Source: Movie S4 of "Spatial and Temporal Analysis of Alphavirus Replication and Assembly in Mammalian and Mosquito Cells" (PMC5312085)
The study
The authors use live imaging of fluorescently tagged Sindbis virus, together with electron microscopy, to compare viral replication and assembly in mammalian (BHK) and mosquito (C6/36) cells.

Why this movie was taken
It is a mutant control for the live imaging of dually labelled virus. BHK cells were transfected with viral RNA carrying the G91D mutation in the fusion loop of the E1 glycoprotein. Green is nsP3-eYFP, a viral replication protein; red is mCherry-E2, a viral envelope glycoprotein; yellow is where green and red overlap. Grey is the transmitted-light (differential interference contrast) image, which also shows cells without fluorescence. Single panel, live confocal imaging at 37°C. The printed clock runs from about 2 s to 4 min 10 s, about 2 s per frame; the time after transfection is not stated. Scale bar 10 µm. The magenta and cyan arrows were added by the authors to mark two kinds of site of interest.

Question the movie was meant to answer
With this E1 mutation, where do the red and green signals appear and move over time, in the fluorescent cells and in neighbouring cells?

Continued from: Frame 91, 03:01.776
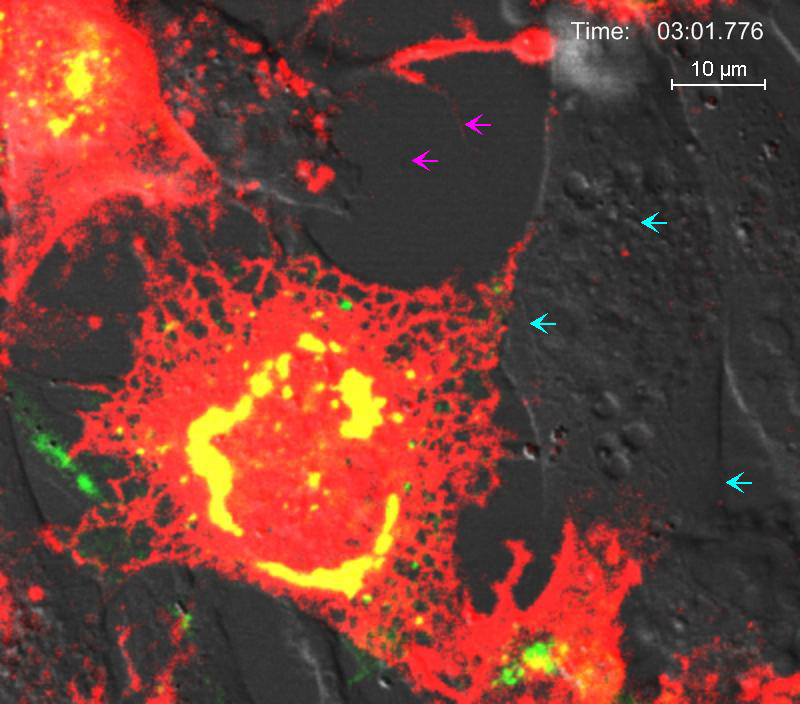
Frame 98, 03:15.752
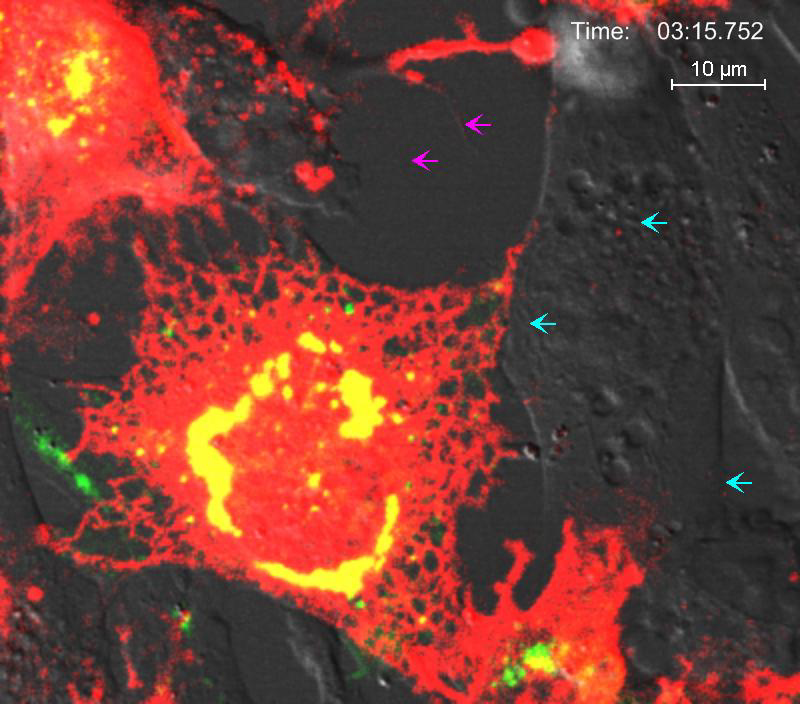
The neighbour's E2 speck keeps heading the same way, moving roughly another 2.4 µm in 14 s toward the upper cyan arrow. About half of this comes in a single 2 s burst of at least 0.6 µm/s, with creeping before and after. Bursts joined by slow stretches make random jostling unlikely, and the burst is within the range of microtubule motors, so carriage inside an endosome is now the better guess; surface movement is not excluded. No nsP3 is evident there, so fusion remains unshown.

The central cell shows directly how chance overlap arises. The compact nsP3 punctum near the gap is E2-free at first, overlaps E2 for several seconds, then stands clear again, while moving only about half a micrometre. An ER-like strand probably passed over it. Faint nsP3 fills some mesh openings, notably near the gap-edge process, which suggests that they are cytoplasm between tubules rather than holes through the cell.

The upper margin refills with finer mesh, and the lobe away from the neighbour opens into sparser strands. The perinuclear arcs are unchanged.

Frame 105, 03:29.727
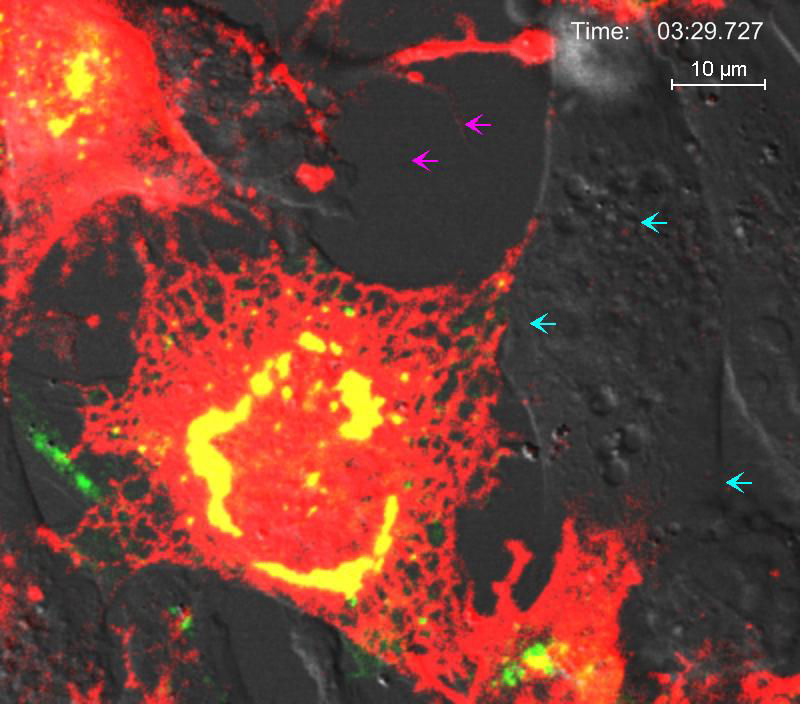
The neighbour's envelope-protein speck loses pace: it creeps less than 1 µm farther toward the upper cyan arrow over 14 s, then becomes barely visible. Its steady run has therefore weakened, and the fading is more likely a shift out of focus than evidence that the particle fused or came apart. No nsP3 is evident in this cell.

In the central cell, ER-like E2 strands on the upper flank away from the neighbour line up roughly radially for several seconds, leaving elongated slots, which fits tubules pulled outward along microtubules radiating from the cell centre. In the lower lobe on that side, a large loop breaks into a finer, patchy mesh, and a side strand shortens.

Faint nsP3 recurs inside an opening beside the lower arc, so the cytoplasmic reading of these openings now extends beyond the gap-edge process. The compact nsP3 punctum near the gap and the perinuclear arcs barely move, remaining mechanically separate from this membrane traffic.

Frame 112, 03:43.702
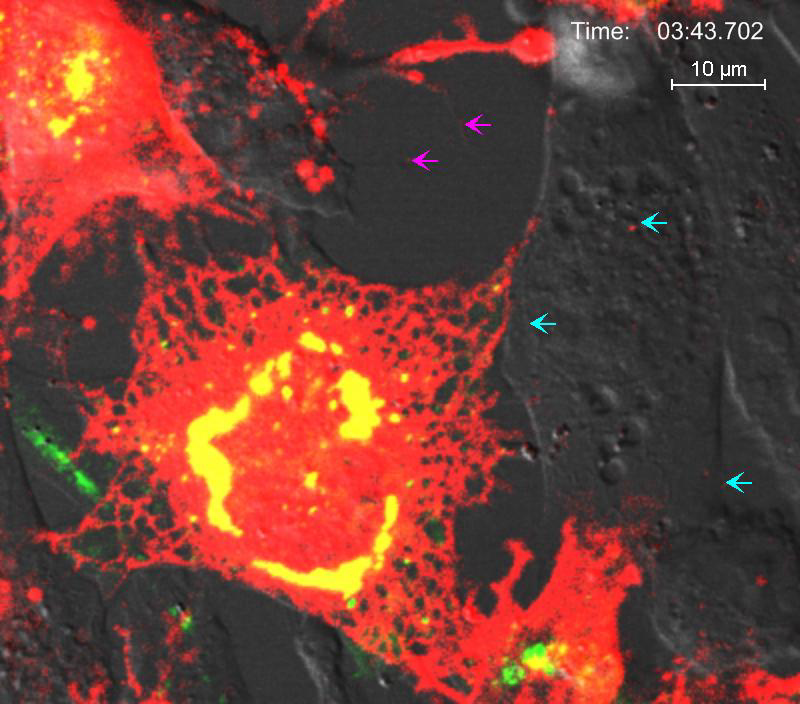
The neighbour's E2 speck never left: it stays traceable while dim and brightens again beside the upper cyan arrow, about 0.8 µm farther on. This supports a brief shift out of focus over loss by fusion or disassembly. With its net travel now slow, tethering at the surface or retention in an endosome both remain possible, and no nsP3 is evident in that cell.

The central cell's ER-like E2 network reorganises along both flanks. Facing the neighbour, spiky strands give way to a smoother, nearly continuous border; in the opposite lobe, patchy membrane resolves into slender tubules with clear junctions. The compact nsP3 punctum near the gap is partly overlapped by E2 at first and then wholly covered as the mesh closes around it, another case of overlap without coordinated movement. Faint nsP3 persists in the opening beside the lower arc, and the perinuclear arcs hold.

Beside the gap, the compact E2 mass separates into at least three rounded bodies, again arguing against full fusion.

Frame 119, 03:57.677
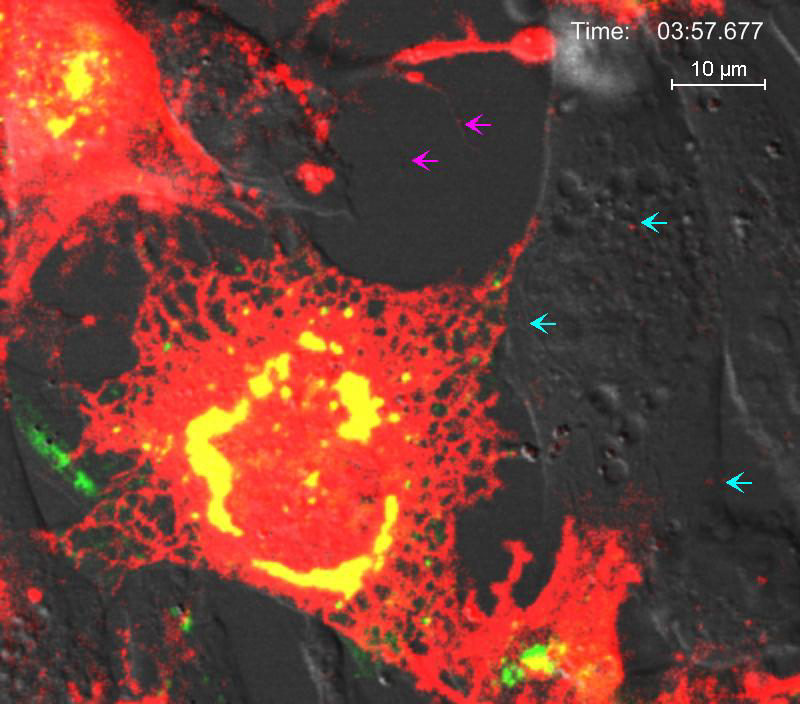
The neighbour's envelope-protein speck has now stopped beside the upper cyan arrow: over 14 s it stays within about half a micrometre and dims. Its earlier directed travel has given way to confinement, as expected of an endosome that pauses or a particle held at the surface. A pause cannot separate these, and without evident nsP3 it says nothing about fusion.

In the central cell, ER-like tubules again divide the cytoplasm more finely. The large nsP3-tinged opening beside the lower arc narrows and is crossed by E2 strands, while a small nsP3 punctum becomes distinct just below it, probably uncovered by, or displaced with, the shifting membrane. The slender tubules in the lobe facing away from the neighbour become a closer, less orderly mesh. The compact punctum near the gap stays covered by E2 throughout, almost without moving, so membrane can cover it for many seconds without carrying it off. The perinuclear arcs hold.

The fine gap strand keeps E2 on its old course, with only a faint trace beyond the upper magenta arrow. It remains attached, and whether its tip retracted cannot be told. The E2 bodies beside the gap press together again.

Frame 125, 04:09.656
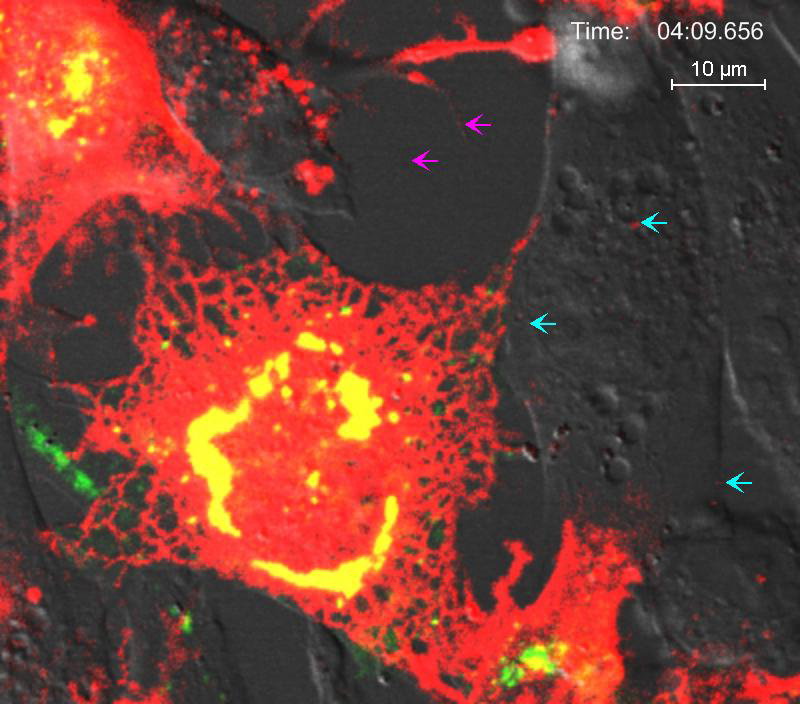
The central cell ends the movie still reshaping its ER-like network. From the lobe facing away from the neighbour, a thin E2-bearing strand reaches about 4 µm outward within roughly 6 s and persists, a speed that fits a motor-drawn ER tubule. Below it, dense mesh resolves into larger polygons tinged with nsP3, extending the cytoplasmic reading of such openings to this lobe. The nsP3-tinged opening beside the lower arc widens again, so its earlier narrowing was reversible, while the perinuclear arcs hold their outline to the end.

The neighbour's envelope-protein speck stays beside the upper cyan arrow, still confined. Near the lower cyan arrow, a faint speck lies about 2 µm from an earlier one, but they cannot be confidently linked.

Across four minutes, E2 membrane moves and neighbours carry E2 specks, yet no nsP3 appears in this one. That is compatible with G91D blocking fusion, but the interval is too short to establish it.

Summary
BHK cells transfected with Sindbis RNA make nsP3, part of the replicase, and E2, an envelope glycoprotein that enters the ER and normally travels to the surface. Both proteins are abundant by 0:02, so the movie shows established expression.

In the central cell they behave differently. Thick, probably perinuclear nsP3 arcs hold their outline to 4:09. Most small nsP3 puncta jostle over about a micrometre, but one runs about 5 µm toward the nucleus between 0:36 and 0:54, then halts. E2 occupies an ER-like polygonal mesh that opens, closes and extends within seconds: openings enlarge by 1:03, loops form by 2:11, one lobe tip advances about 3 µm by 2:25, and a new strand grows about 4 µm near the end.

A fine E2 process in the gap stays attached but loses E2 from its outer 2 µm after about 1:04. The neighbour's brightest E2 speck can be followed from start to end. It moves in stop-and-go runs with sharp turns, rests from about 1:40 to 2:50, then travels to the upper cyan arrow and stops by 3:44. Its path is over 10 µm, its net shift about 4 µm. No nsP3 becomes evident there.

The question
The movie answers this partly. In expressing cells, nsP3 stays mainly in nearly immobile assemblies and local puncta, with an occasional transported one, while E2 fills moving ER-like membrane and thin processes. Overlap in the arcs persists, but abundant E2 makes association uncertain. Peripheral overlap comes and goes, as around 3:15 and 3:43.

By the magenta arrows, an E2 strand stays attached, and a lone E2 speck drifts briefly in the gap at about 0:54–0:56; its release is not seen. Near the upper cyan arrow, the neighbour's E2 speck moves and then stops. In the next cell another runs at up to 0.8 µm/s (about 2:36), probably carried by motors, so E2-bearing material is likely inside cells without visible E2 production. This fits related work in which mCherry-E2 G91D particles entered neighbours but seemed unable to fuse, presumably trapped in endosomes [PMC4690852]. Four minutes, no wild-type comparison in this movie and no fusion or endosome marker mean it cannot itself establish entry or its failure.

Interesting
1. Elongated nsP3 assemblies beside the central cell's far lobe contain little E2 throughout. They could be peripheral aggregates of that cell, or belong to an overlapping cell making little E2. The low E2 is fairly certain; its cause is not. A membrane dye with z-stacks would settle ownership, and double-stranded RNA staining would test for replication.

2. The nsP3 arcs keep their shape while one small punctum is carried past them through the same cytoplasm. Chikungunya nsP3 granules likewise include static and motile classes and show little internal exchange after photobleaching [PMC6069192]. I am confident of the two behaviours here, not the mechanism. Photobleaching recovery would test exchange, and nocodazole or latrunculin would test transport and anchoring.

3. The neighbour's E2 speck alternates runs of up to about 0.6 µm/s with long rests, and ends near vacuoles. An endosome retaining fusion-defective virus is the better guess; a surface particle is possible. Confidence is high for the movement and moderate for its location. Rab5 or Rab7 markers, acid-stripping of surface virus, and matched wild-type tracking would help distinguish these.

